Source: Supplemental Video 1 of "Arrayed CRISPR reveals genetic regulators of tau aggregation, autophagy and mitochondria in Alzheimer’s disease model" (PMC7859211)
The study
The authors knock out human genes one per well in a human neuroblastoma line (SH-SY5Y) that overexpresses mutant tau, and use imaging to test effects on tau, autophagy, lysosomes and mitochondria.

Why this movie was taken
It follows lysosomes live in cells treated to induce tau aggregation. SH-SY5Y cells expressing P301L tau-EGFP were differentiated into neurons (low serum, retinoic acid, then BDNF medium), which limits cell movement. They were infected with LAMP1-RFP to label lysosomes; from the next day they were treated with synthetic tau fibril seeds overnight, then with LLME for 1 h to let seeds escape lysosomes. Green should be tau-EGFP and orange LAMP1-RFP (inferred; the frames carry no colour key). Single panel, imaged on an Operetta CLS confocal. Scale bar 100 µm. Frame interval, total duration and the start time relative to seeding are not given. No untreated control is shown.

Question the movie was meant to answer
How are lysosomes and tau distributed in these cells, and does the position, size or grouping of lysosomes change over time, within or between cells?

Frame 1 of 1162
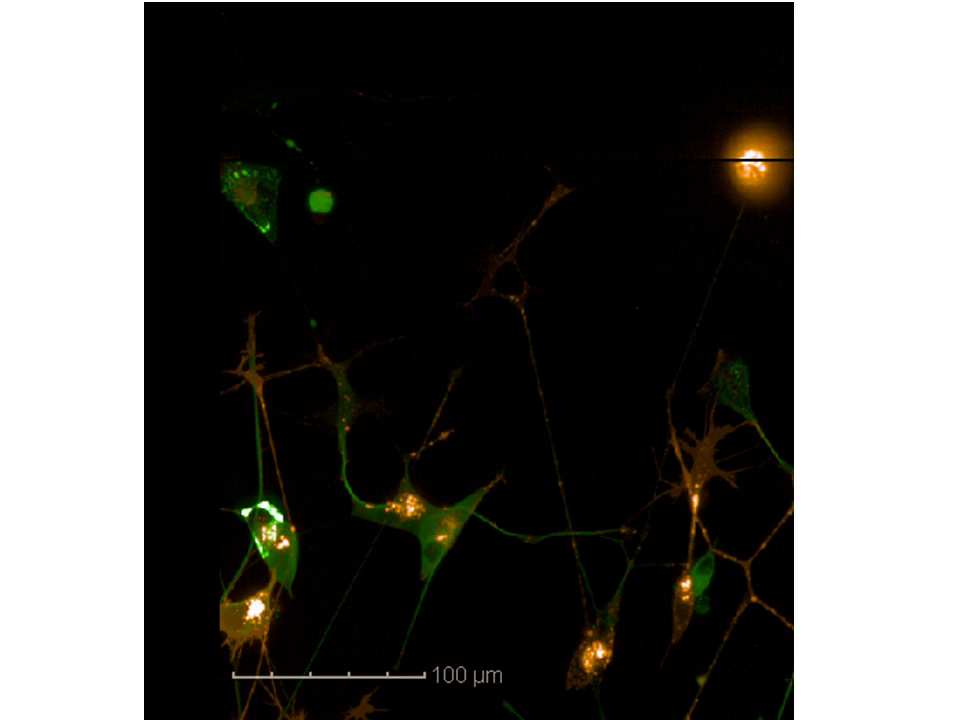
These SH-SY5Y neuron-like cells carry P301L tau-EGFP, a mutant tau that binds microtubules less well and aggregates readily, and most also carry LAMP1-RFP, which marks lysosomal membranes. Lysosomes normally ride microtubules, with kinesins taking them outward and dynein returning them toward the nucleus, where they degrade endocytosed and autophagic cargo. Internalised tau seeds reach this compartment; LLME permeabilises it, which should let seeds meet cytosolic tau. The movie asks how lysosome position, size and grouping then change.

At the start, lysosomes are gathered mainly in the cell bodies as dense, probably perinuclear, clusters, while small LAMP1 puncta dot neurites that run up to and beyond 100 µm between cells. One frame cannot show which puncta are moving. LAMP1 also outlines spiky, spread processes, probably because overexpressed protein reaches the plasma membrane. Tau fills several somata and neurites smoothly, as expected for soluble or microtubule-bound protein. One cell instead holds an intense tau arc around many small LAMP1 puncta; the smooth-tau soma pressed against it holds a few larger lysosomes and may be a separate cell. Other cells have tau puncta. These are candidate aggregates, though brightness alone cannot prove it. Expression varies: some tau-rich cells show little LAMP1. A rounded LAMP1-bright cell and a smooth tau-filled sphere may be stressed or dying, but without a control neither can be attributed to seeds or LLME.

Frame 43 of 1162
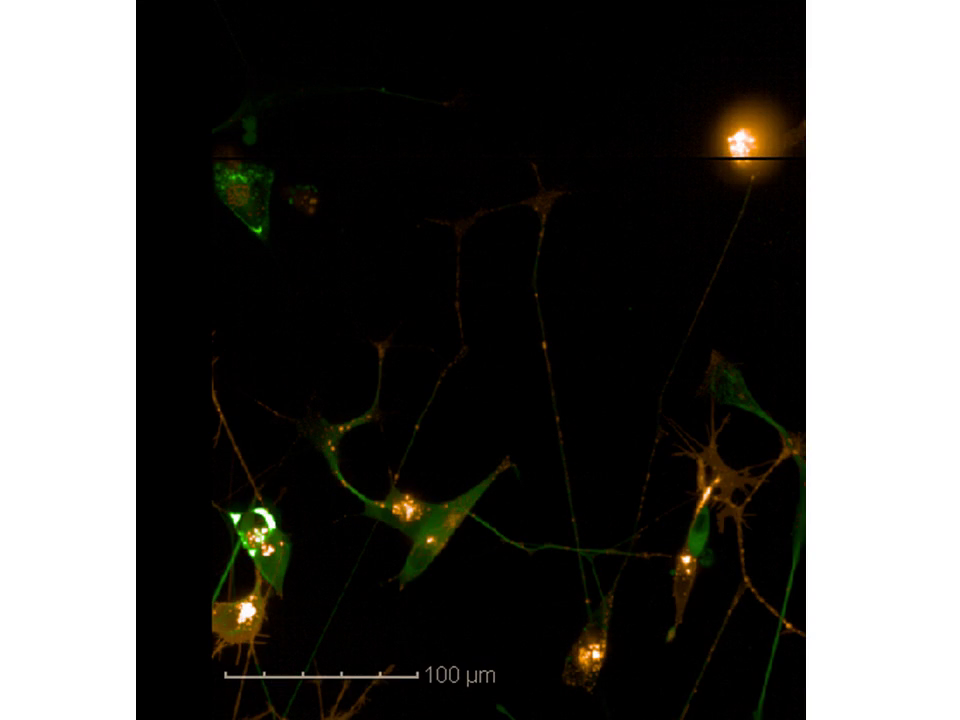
The cells are remodelling their neurites while keeping most lysosomes in the soma. A thin, beaded LAMP1 strand roughly 60 µm long now joins the tip of the thin neurite rising past the central cell to the branched end of the lower soma's long neurite. It may be new outgrowth or a tether drawn out by adhesion; one still cannot tell. The lower soma's neurite has lost its loop and carries compact growth cones, so the spiky, spread structures noted earlier are probably growth cones. The central cell withdraws its own short upper neurite. This fits continuing microtubule and actin turnover rather than general collapse.

The right-hand cell moves about 14 µm toward a large, elongated LAMP1 body in the neurite above it, so the gap between that body and the somatic cluster narrows from about 45 to 37 µm. Larger LAMP1 puncta also sit in the central cell's leftward process, which has sent up a thin branch; they may have been transported there or fused in place.

The intense tau keeps its arc around its lysosomes, which suggests a stable deposit. The smooth tau sphere is gone from its place, perhaps detached, and a small body with mixed LAMP1 and tau puncta lies there. Seeds or LLME cannot be blamed without a control.

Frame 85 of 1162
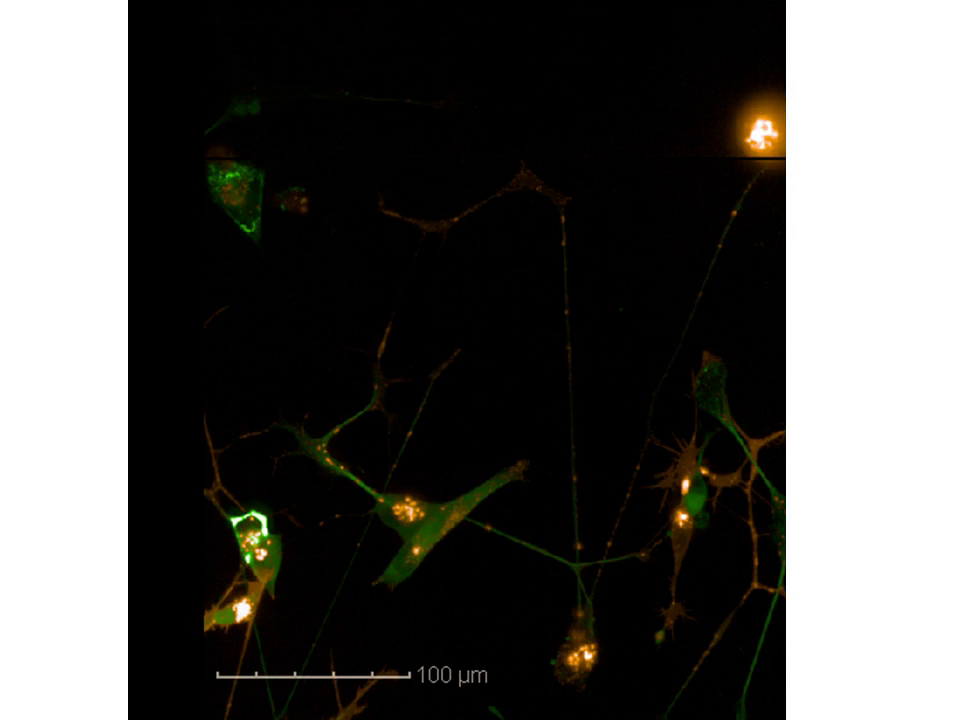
The right-hand cell is closing on the large LAMP1 body in its neurite, while other neurites break contacts and pull taut. Its lysosome cluster moves about 23 µm upward with the soma and an adjoining tau-filled soma, trailing a thin process with a small spread end. The gap to the LAMP1 body shrinks to about 17 µm, mostly because the soma advances, so this grouping of lysosomes is probably driven by cell movement more than by transport along the neurite.

The thin neurite rising past the central cell has lost its roughly 60 µm distal strand, by retraction or detachment; a faint strand now runs from the growth cone it met to the central cell's upward branch. The lower soma's long neurite has straightened and forms a sharp Y-junction with a tau-filled process leaving the spindle-shaped cell beside the central cell. Straight segments meeting at angles suggest adhesion under tension.

The large LAMP1 punctum partway up the lower soma's neurite is gone and one now sits just above the Y-junction; transport is possible, though individual puncta cannot be followed across this gap. The intense tau now forms an angular, partly open frame around its lysosomes, still a persistent but deformable deposit.

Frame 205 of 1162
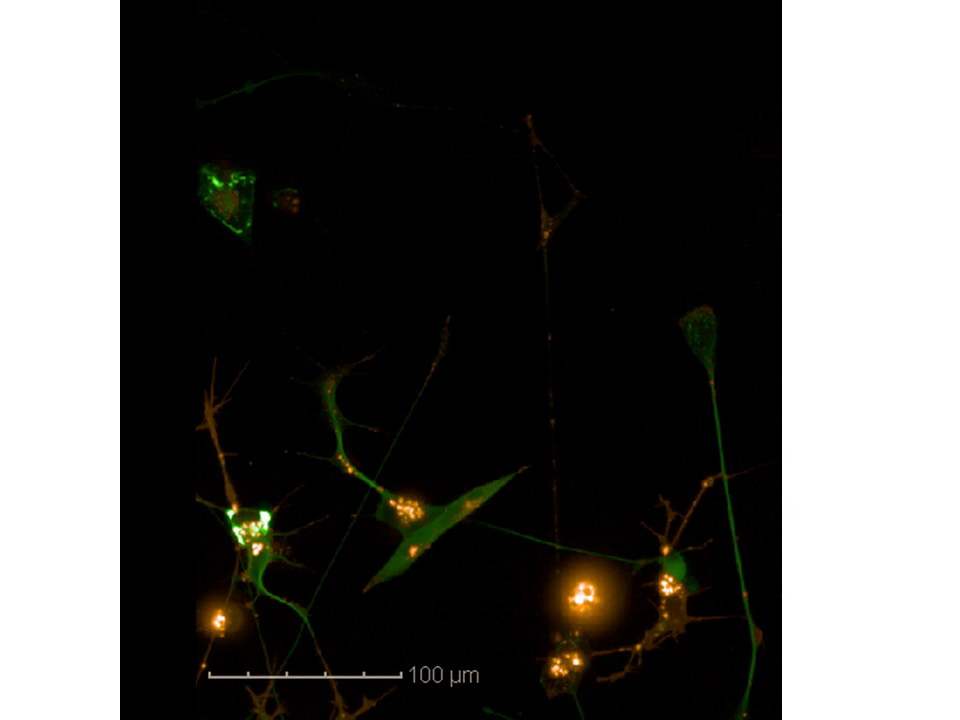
A rounded, LAMP1-bright cell is reeled in along the thin neurite joining it to the lower soma, travelling about 260 µm. Its three successive steps are roughly 150, 80 and 25 µm, so it slows as the neurite shortens, which fits tension release or active retraction pulling a weakly attached cell better than crawling. Its lysosome cluster travels with it, so the new grouping between cells reflects cell displacement, not lysosomes crossing between cells.

The right-hand cell makes a return trip of its own. Its soma climbs another 28 µm until its lysosome cluster adjoins the large LAMP1 body in its neurite, then drops back by over 60 µm, with large puncta trailing in its upper process. Its brightly labelled cluster area roughly doubles while the central cell's barely changes, so peripheral lysosomes have probably joined the soma, gathered up by the moving cell. Its lower process widens, carries LAMP1 puncta and bends toward the lower soma.

The Y-junction has come apart, and the spindle-shaped cell's process now runs straight to the right-hand cell, supporting adhesion under tension. The central cell withdraws its leftward branch, yet its somatic lysosomes stay put. The intense tau opens into lumps flanking its lysosomes. The cell just below it rounds up, suggesting loss of adhesion; its cause is unknown.

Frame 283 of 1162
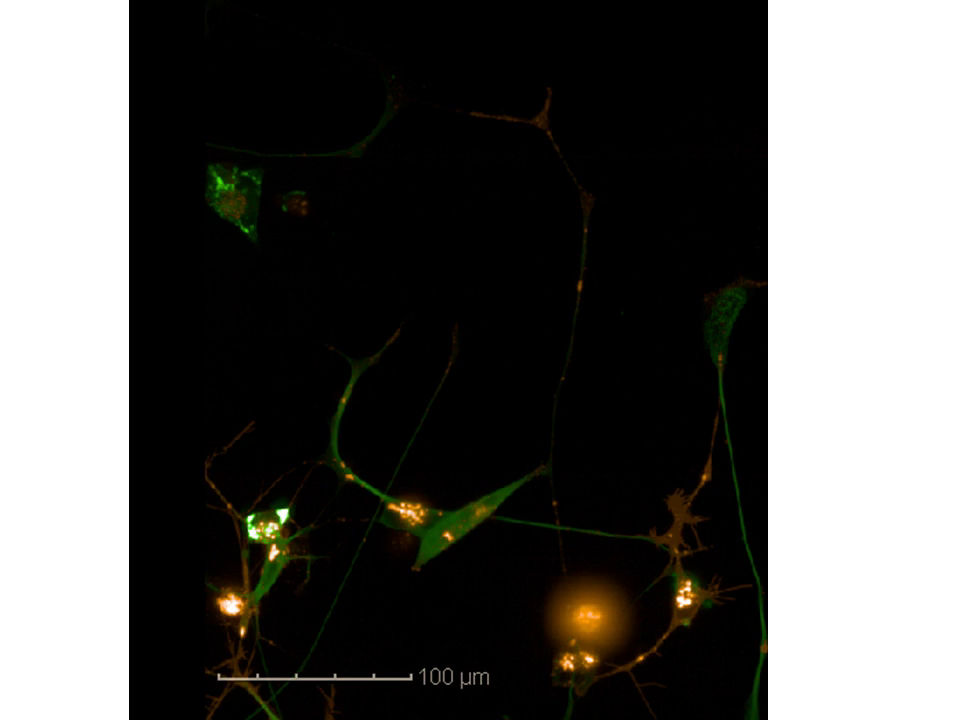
The neurites are exploring and gaining contacts while the main lysosome clusters stay in their somata. The right-hand cell spreads a new growth cone upward, and its upper process first meets the long tau-filled neurite beside it, then reaches along it toward that neurite's broad tip. This suggests guidance by adhesion between neurites. Its widened lower process thins but stays reaching toward the lower soma, so that spread was temporary. The large LAMP1 puncta that trailed above its soma give way to a fuller somatic cluster, probably completing their gathering there.

The lower soma's long neurite, which passes the edge of the reeled-in cell, resolves its looped end into one process with a new side branch. It then bends to meet the spindle-shaped cell's tip, probably adhering there. LAMP1 puncta line its upper part midway, then become sparser with one larger punctum; transport, clustering or fusion could explain this.

The reeled-in cell stays put but blurs, probably because it sits above the focal plane, so its lysosomes cannot be sized. The intense tau persists as corner lumps around its lysosomes, with no clear spread to neighbours.

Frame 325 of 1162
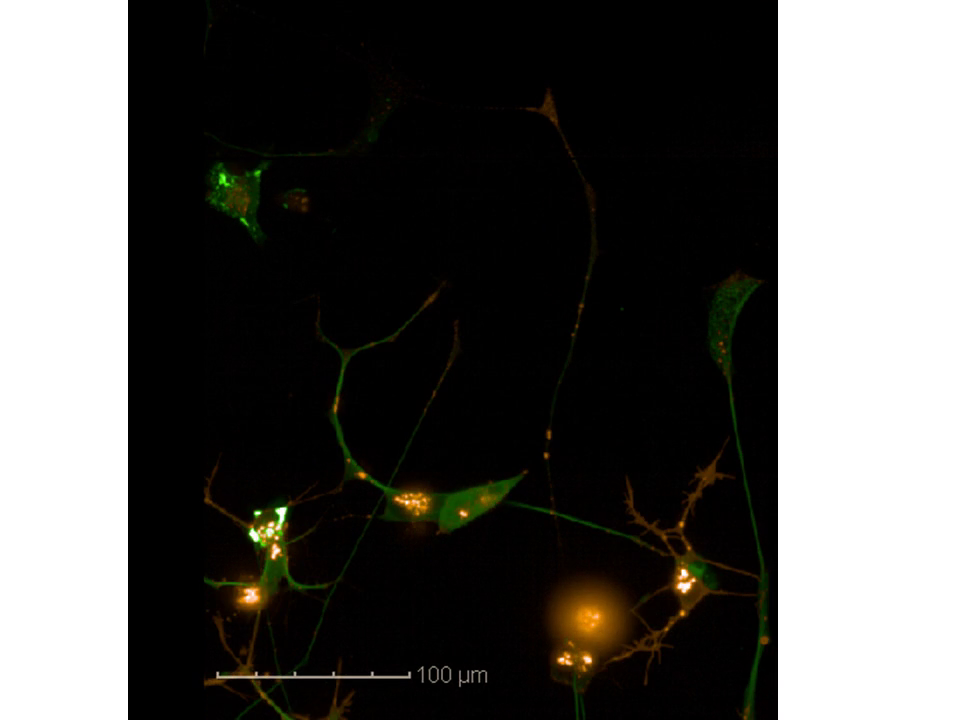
The right-hand cell is reshaping its arbor while its lysosomes stay clustered in the soma. Its broad upper growth cone resolves into two spiky branches, and the process that reached the tau-filled neurite's broad tip is no longer there, so that contact was temporary. Two thin side processes now meet the same neurite lower down, and the lower process spreads again near the lower soma. Such trial and loss probably reflects actin-driven exploration, with branches kept only where adhesion holds. LAMP1 puncta sit along the new branches and at their bases, perhaps delivered there or paused at branch points.

The spindle-shaped cell's tip parts from the lower soma's long neurite as its lysosomes shift about 17 µm with the shortening soma, so that adhesion was weak. Two large LAMP1 puncta now lie close together on this neurite, which suggests transport, though fusion is possible. The central cell lengthens its forked neurite, one branch by about 35 µm, which argues against general decline. The intense tau still flanks its lysosomes, with no clear spread to neighbours.

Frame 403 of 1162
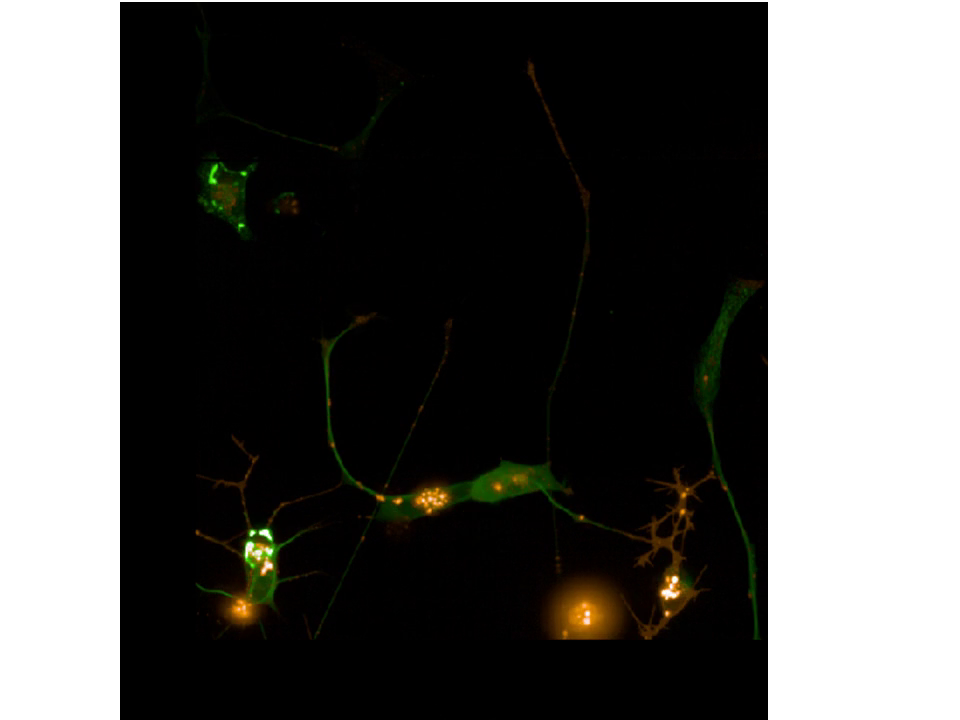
The cells are trading neurite contacts, and lysosomes move within neurites and with shifting somata. The spindle-shaped cell regains the lower soma's long neurite, then spreads a broad, spiky end past it. Its lysosomes shift by about 26 µm with the soma and the central cell's by about 13 µm, suggesting that traction displaces both clusters.

On the lower soma's neurite, the large LAMP1 pair gives way to one large punctum about 40 µm nearer that soma, then to small puncta closer still. That suggests inward transport toward its own soma, perhaps dynein-driven, although fusion or replacement is possible.

The right-hand cell drops its two side contacts on the tau-filled neurite for one higher up, and its upper branches become a spiky lattice. The central cell loses its fork, leaving one hooked end, so its earlier lengthening was temporary. The intense tau draws into a more rounded rim around its lysosomes, with no clear spread. Cropping hides the lower soma.

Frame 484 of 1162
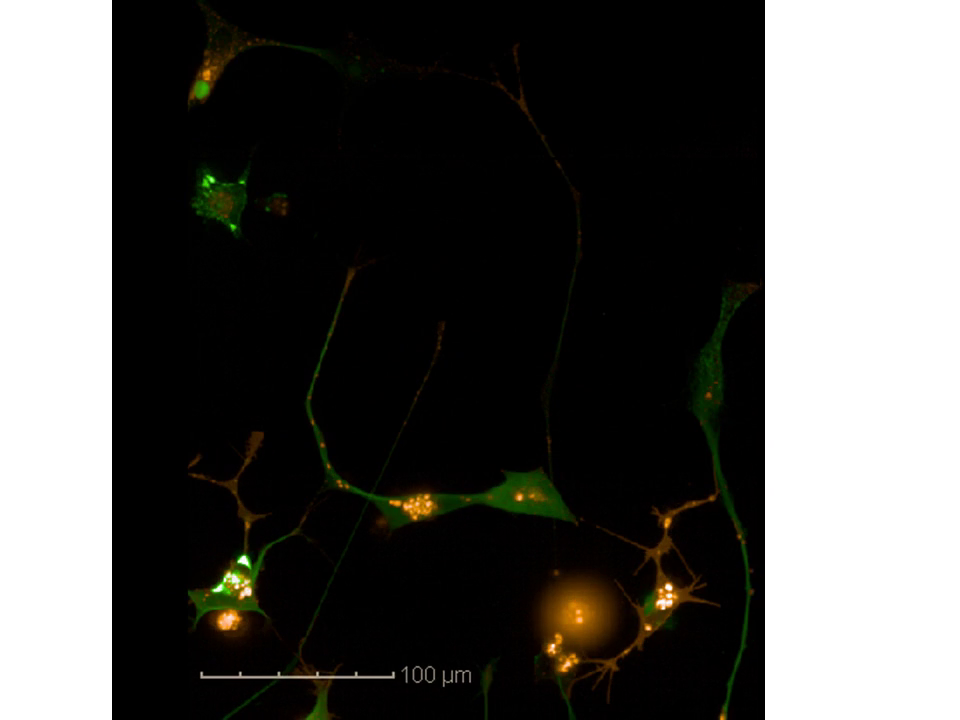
The cells keep swapping neurite contacts under tension, while their main lysosome clusters stay somatic. The spindle-shaped cell loses its tau-filled process to the right-hand cell and tapers to a point, yet later a thin LAMP1-labelled branch from the right-hand cell nearly bridges the gap again. The right-hand cell's lattice is pruned to a few branches, and its two contacts on the tau-filled neurite become one. Its lower process meets the lower soma, then loses spikes and slims. Such stabilised contacts probably leave fewer exploratory protrusions.

The central cell straightens its hooked neurite, then lengthens it by roughly 15 to 20 µm, with LAMP1 puncta along it. At the top, a neurite pulls straight and meets the upper branch of the lower soma's long neurite; its soma, now in view, holds a smooth tau sphere beside lysosomes, of unclear nature.

The intense-tau cell flattens, and its tau rim gathers into a cap and clumps over its lysosomes, suggesting rearrangement with cell shape rather than clear growth or spread.

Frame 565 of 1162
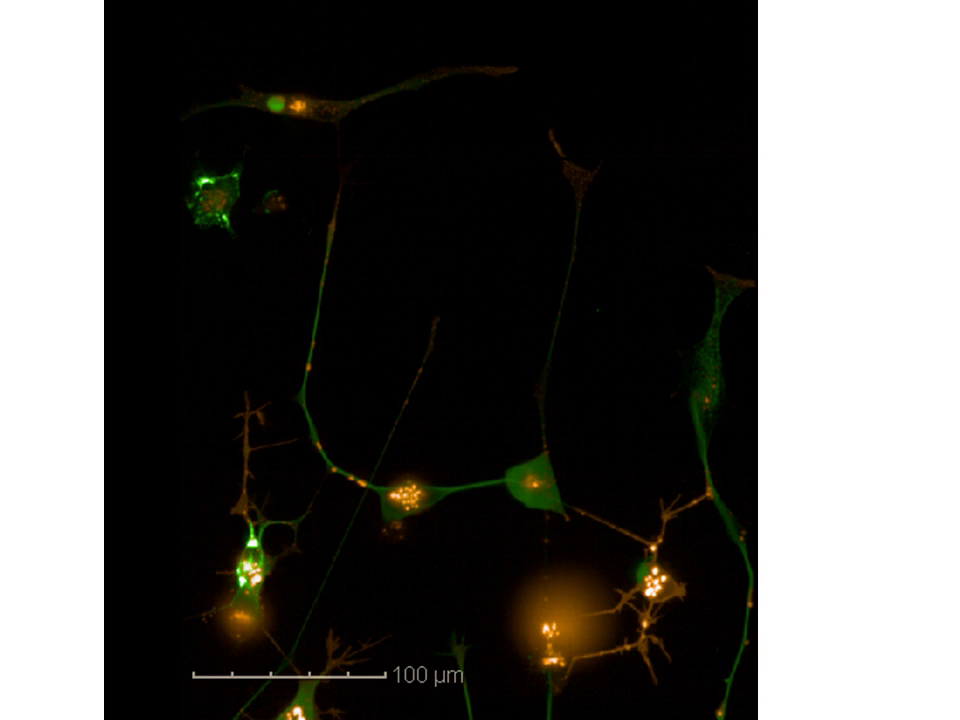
The neurites are exchanging long-range contacts, and one soma carries its lysosomes with it as it moves. The top cell parts from the lower soma's long neurite, which loses roughly 80 µm of its distal end and then spreads a new growth cone and regrows about 25 µm. That recovery argues against degeneration. The top soma shifts about 40 µm, its tau sphere and lysosomes travelling together. The central cell's neurite extends about 50 µm, mostly late, along a faint thread to meet this soma, so cell-to-cell adhesion probably guides it.

The right-hand cell completes its contact with the spindle-shaped cell, whose link to the central cell thins and tightens. It also resolves a spiky spread into one process toward the reeled-in cell, while its large lysosomes stay clustered in the soma.

The intense-tau cell narrows, drawing its tau clumps into line with its lysosomes, which supports passive rearrangement with cell shape. Transfer of tau or lysosomes between cells is not evident.

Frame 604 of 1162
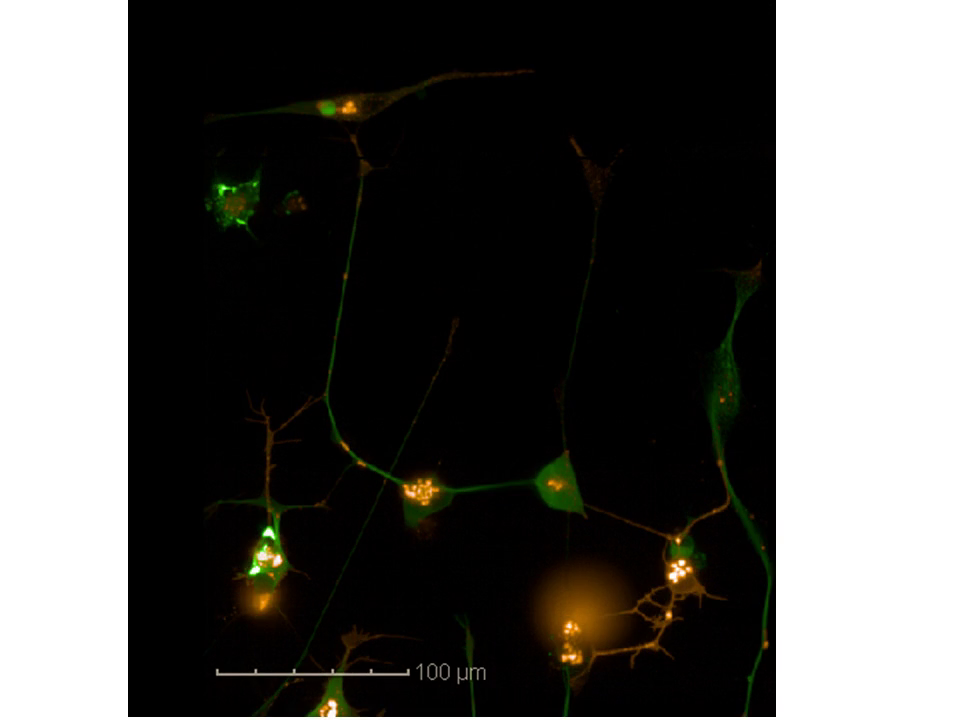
The intense-tau cell builds a new contact with the central cell's long neurite. A thin side branch from its upper process turns and reaches the bend in that neurite, and the looped process above the clumps opens into tau-filled arms spreading to both sides. Smooth tau in those arms persists beside the clumps, though it may belong to the smooth-tau soma pressed against them. The clumps stay around the somatic lysosomes, so contact brings no visible transfer.

The central cell loses the LAMP1 puncta nearest its soma, while its somatic cluster shifts about 5 µm toward the neurite base and the LAMP1 bodies farther out lengthen. These puncta may have joined the cluster, perhaps with dynein's help, or merged outward; they cannot be tracked individually. The far end of this neurite spreads a small growth cone while still touching the top soma, whose tau sphere and lysosomes move together by about 15 µm, again as cell movement.

The right-hand cell resolves its forked upper contact into one smooth process and reshapes its lower branches into loops, fitting the pruning after adhesion suggested earlier. Its lysosomes stay clustered.

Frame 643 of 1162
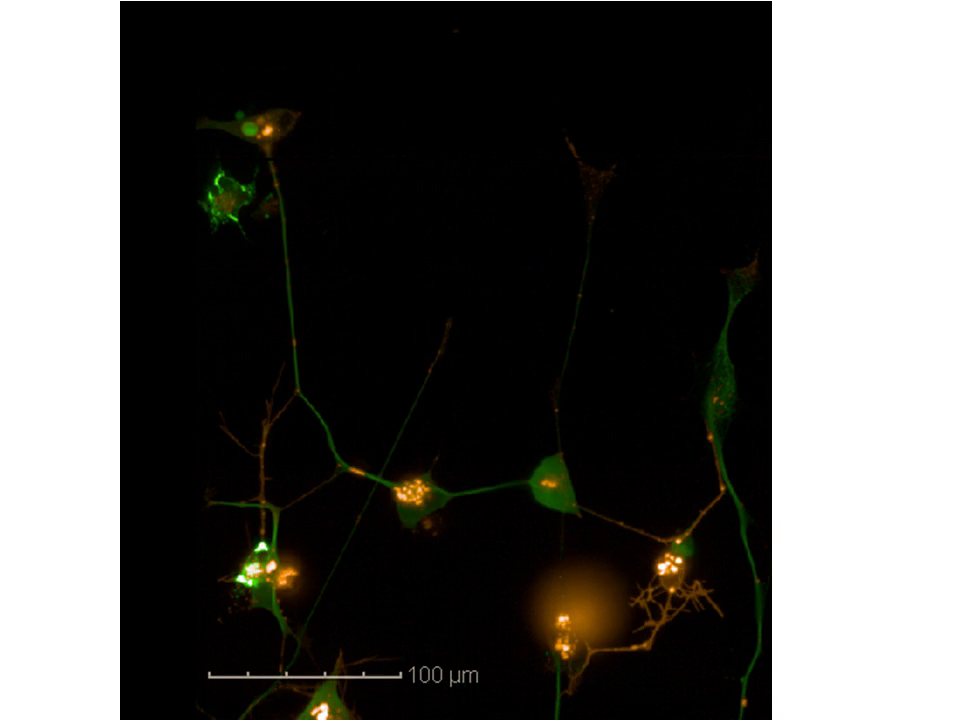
The cells are turning new neurite contacts into load-bearing links. The top soma withdraws its long free process and moves about 37 µm while still joined to the central cell's neurite, whose far end swings with it. The intense-tau cell's arm completes its contact with that neurite. The neurite now kinks sharply at this junction and at the upper side branch, as expected if adhesions carry tension from actomyosin or microtubule motors.

The two LAMP1 bodies near the central soma are replaced by one elongated body slightly nearer the soma; clustering, fusion or inward transport could explain this. The main somatic clusters persist, with the top cell's moving along with its soma.

The intense-tau cell extends a smooth tau-filled process downward, yet its clumps stay by its lysosomes, with no clear transfer. The blurred LAMP1-bright body below it now lies alongside, perhaps an attached cell or remnant.

The right-hand cell's loops become a spiky tangle while its lower contact persists, weakening the idea that adhesion leads to lasting pruning.

